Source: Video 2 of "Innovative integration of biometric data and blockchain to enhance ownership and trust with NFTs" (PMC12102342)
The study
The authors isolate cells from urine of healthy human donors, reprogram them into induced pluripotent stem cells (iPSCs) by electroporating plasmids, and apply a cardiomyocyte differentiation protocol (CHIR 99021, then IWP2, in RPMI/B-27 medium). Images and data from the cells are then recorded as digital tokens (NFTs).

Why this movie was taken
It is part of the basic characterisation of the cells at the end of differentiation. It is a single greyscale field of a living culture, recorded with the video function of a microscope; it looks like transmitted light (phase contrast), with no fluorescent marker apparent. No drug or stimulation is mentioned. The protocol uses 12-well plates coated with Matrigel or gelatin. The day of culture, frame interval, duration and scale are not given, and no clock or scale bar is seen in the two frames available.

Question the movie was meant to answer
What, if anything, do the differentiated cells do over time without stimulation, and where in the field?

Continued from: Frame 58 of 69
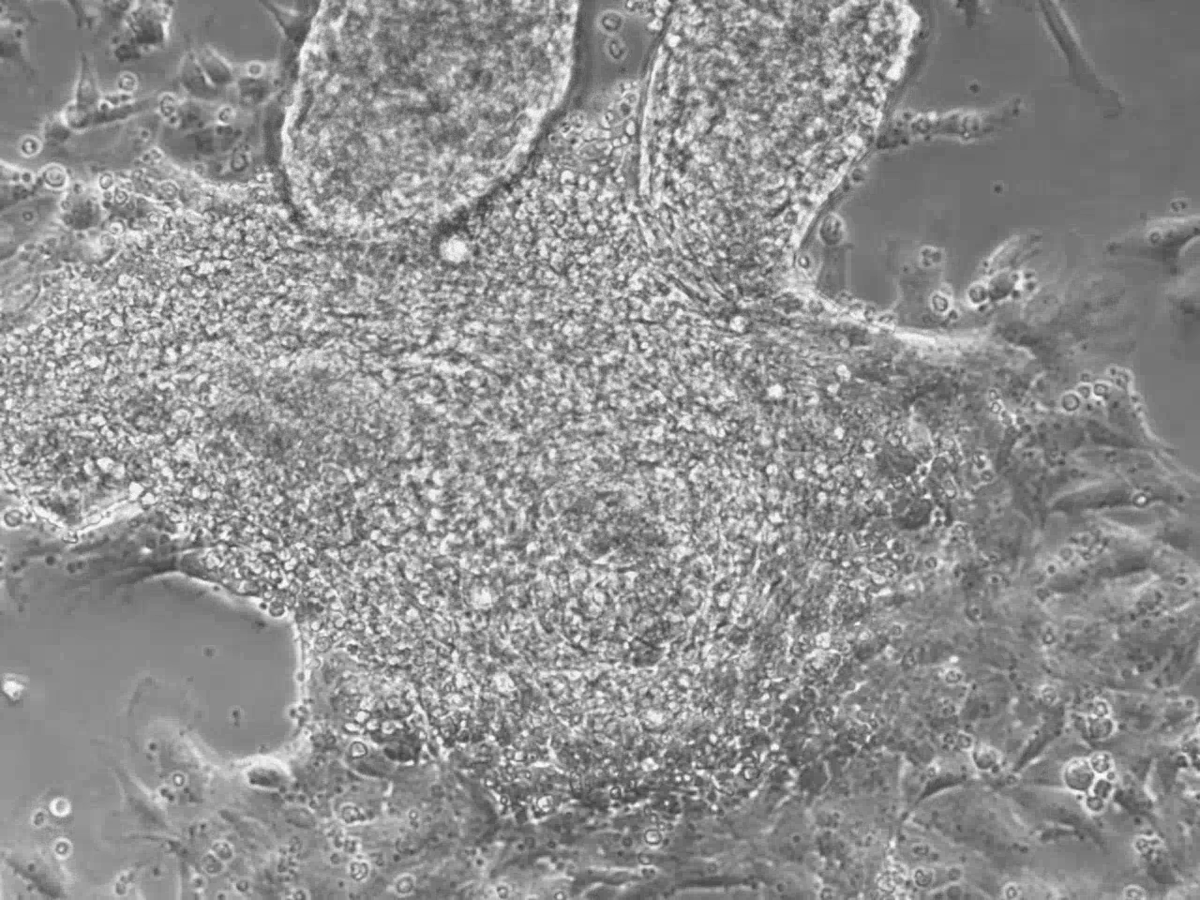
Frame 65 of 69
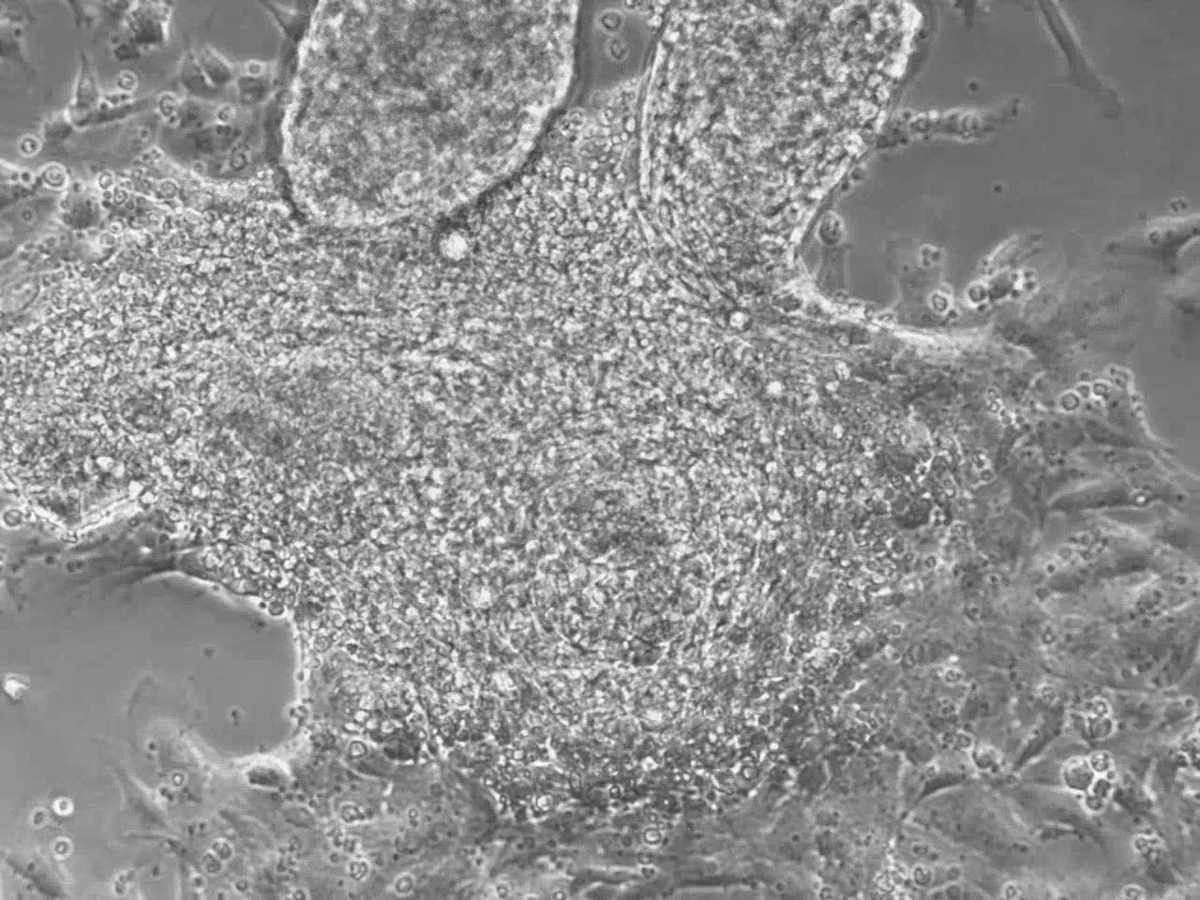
The second lobe beats first and the first lobe follows about two frames later, confirming that their order has reversed. Both rest through frame 62. At frame 63 the second lobe draws back and the tiny cell at its notch fades. At frame 64 it is fully pulled in, while the first lobe has barely moved. At frame 65 the first lobe's rim sharpens and draws back, with the bright cell beneath it following, as the second lobe is already easing.

The second lobe's latest interval is about 15 frames and the first lobe's about 16. The first lobe led by about three frames near frame 17, and the second now leads by about two. One pacemaker with a fixed route would keep its order, so each lobe probably has its own pacemaker-like cells, with weak or absent electrical coupling across the sheet. Each still tugs the sheet, so they remain linked mechanically. In human embryonic stem cell-derived heart clusters, two clusters with different beating intervals came to share one after they were joined (PMC8178324), which is not seen between these lobes. The flat marginal cells remain still.

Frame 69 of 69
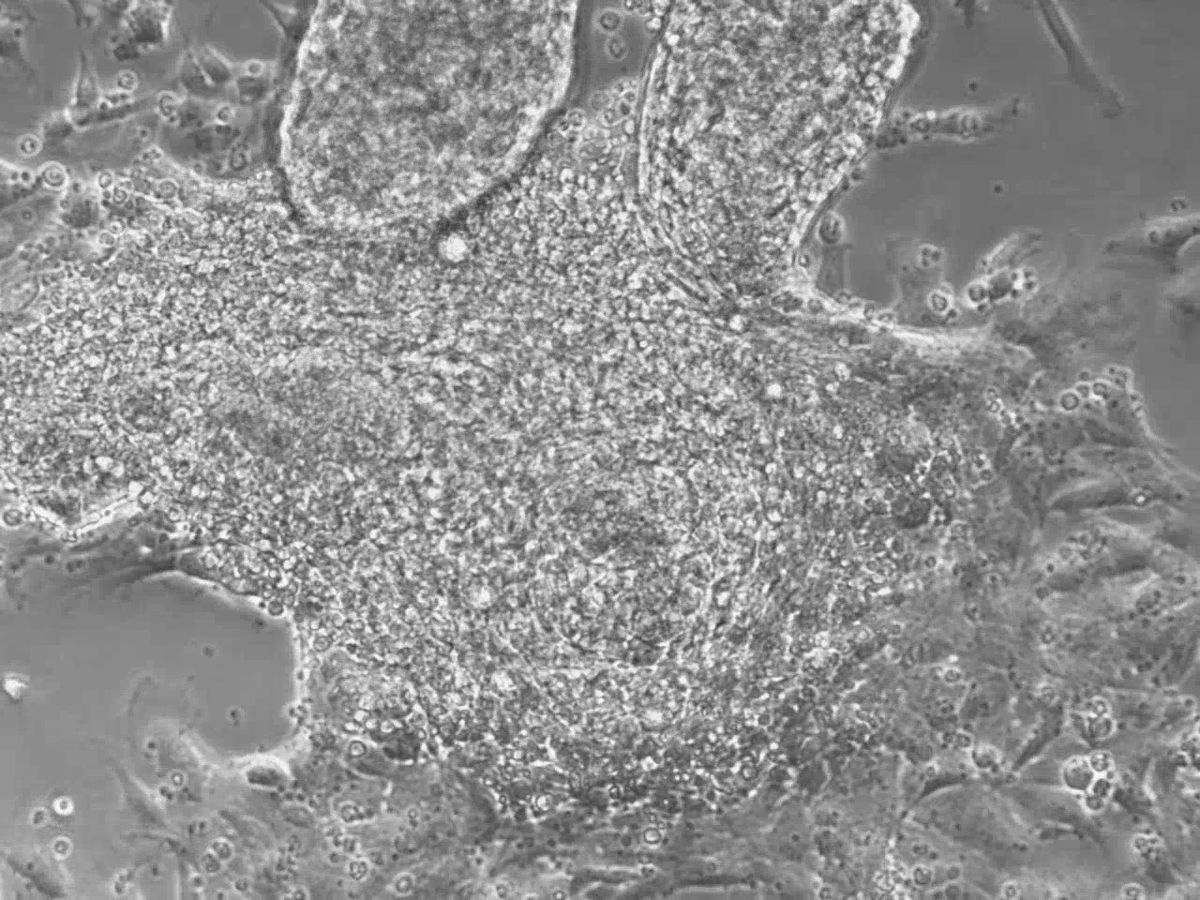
The first lobe reaches the peak of its beat and relaxes, while the second has almost finished relaxing. At frame 66 the first lobe's rim and the bright cell below it are furthest drawn back, and the tiny cell is already reappearing in the second lobe's notch. By frame 67 the second lobe is back to its angular resting shape. The first lobe is about three-quarters recovered at frame 68 and close to rest at frame 69. Calcium is probably being cleared and myosin releasing actin, with stretched matrix recoiling.

Over the movie the second lobe beats five times, about 14 to 15 frames apart, and the first four times, about 16 to 17 apart, each time reversibly and with no sign of fatigue. The flat marginal cells never join in. This is good functional evidence for cardiomyocytes in, or pulling on, each lobe, and for two rhythms in one tissue. Without markers or calcium and voltage recordings it cannot show purity, maturity or pacemaker site, and without a frame interval the rates are unknown.

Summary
This tissue, derived from a donor's reprogrammed urine cells, behaves like spontaneously beating heart muscle with two separate rhythms. Two thick lobes join a dense sheet, bordered by flat, probably non-cardiac cells. The second lobe contracts five times, peaking near frames 6, 20, 34, 49 and 64, about 14.5 frames apart. The first lobe contracts four times, peaking near frames 17, 34, 50 and 66, about 16 frames apart. Because the intervals differ, the first lobe leads by about three frames at its first complete beat, the lobes nearly coincide at 34 and 49–50, and the second leads by about two at the end. Each beat shortens in about two frames and largely recovers in about three, followed by rest.

In other iPSC-derived cardiomyocytes, pacemaker-like depolarisation triggers calcium entry and release, myosin shortens the cells, and calcium removal lets them relax. The same cycle probably runs in each lobe. As the lobes draw back, the dense sheet below is stretched by a little under one percent, so it is probably pulled more than it pulls. A loose rounded cell near the lower bare area creeps one way throughout, unlike the reversible lobe movements.

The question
Without any stimulation mentioned, the tissue contracts and relaxes repeatedly, driven from the two lobes, with the sheet between and below them following. Flat marginal cells show no beat beyond a slow, even drift of the whole field. The movie answers clearly that beating occurs, where it is seen and that the two lobes keep different intervals; it answers only partly where it originates. The clearest contrasts are frame 17 (first lobe contracted, second at rest), frame 20 (second contracted, first mostly recovered), frame 50 (both) and frames 40–43 (neither). The second lobe moves almost as one piece, so some of its pulling muscle may lie outside the field. Without frame timing the rates are unknown; without markers, cardiomyocyte identity is strongly supported but purity and maturity are not shown.

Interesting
First, two rhythms run in one continuous-looking tissue. The lobes probably have their own pacemaker-like cells and are poorly coupled electrically, since one fires within two or three frames of the other without bringing it into step. In human embryonic stem cell-derived clusters, joining two with different intervals gave a shared one (PMC8178324). I am confident of the changing order, less so of its cause: weak coupling or variable conduction are not excluded. Voltage imaging across the sheet, pacing one lobe, and connexin 43 staining would test this.

Second, the sheet between the lobes is pulled about as far at frame 50 as the two separate pulls at frames 17 and 20 added together, and strands fan from the second lobe into the stretched region. The tissue is therefore mechanically joined even if its rhythms are not. The strands may be aligned cells or matrix carrying force; their identity is a guess. Troponin T, collagen and fibronectin staining with traction-force mapping would test this, and local blebbistatin on one lobe should leave the other's pull.

Third, the second lobe's interval rises from about 13.8 to 14.9 frames over four cycles. This may be slow pacemaker drift or ordinary variability; with few beats and coarse sampling, confidence is low. Longer, faster, timed recordings, with ivabradine to inhibit HCN channels, would measure it and test one pacemaker mechanism.

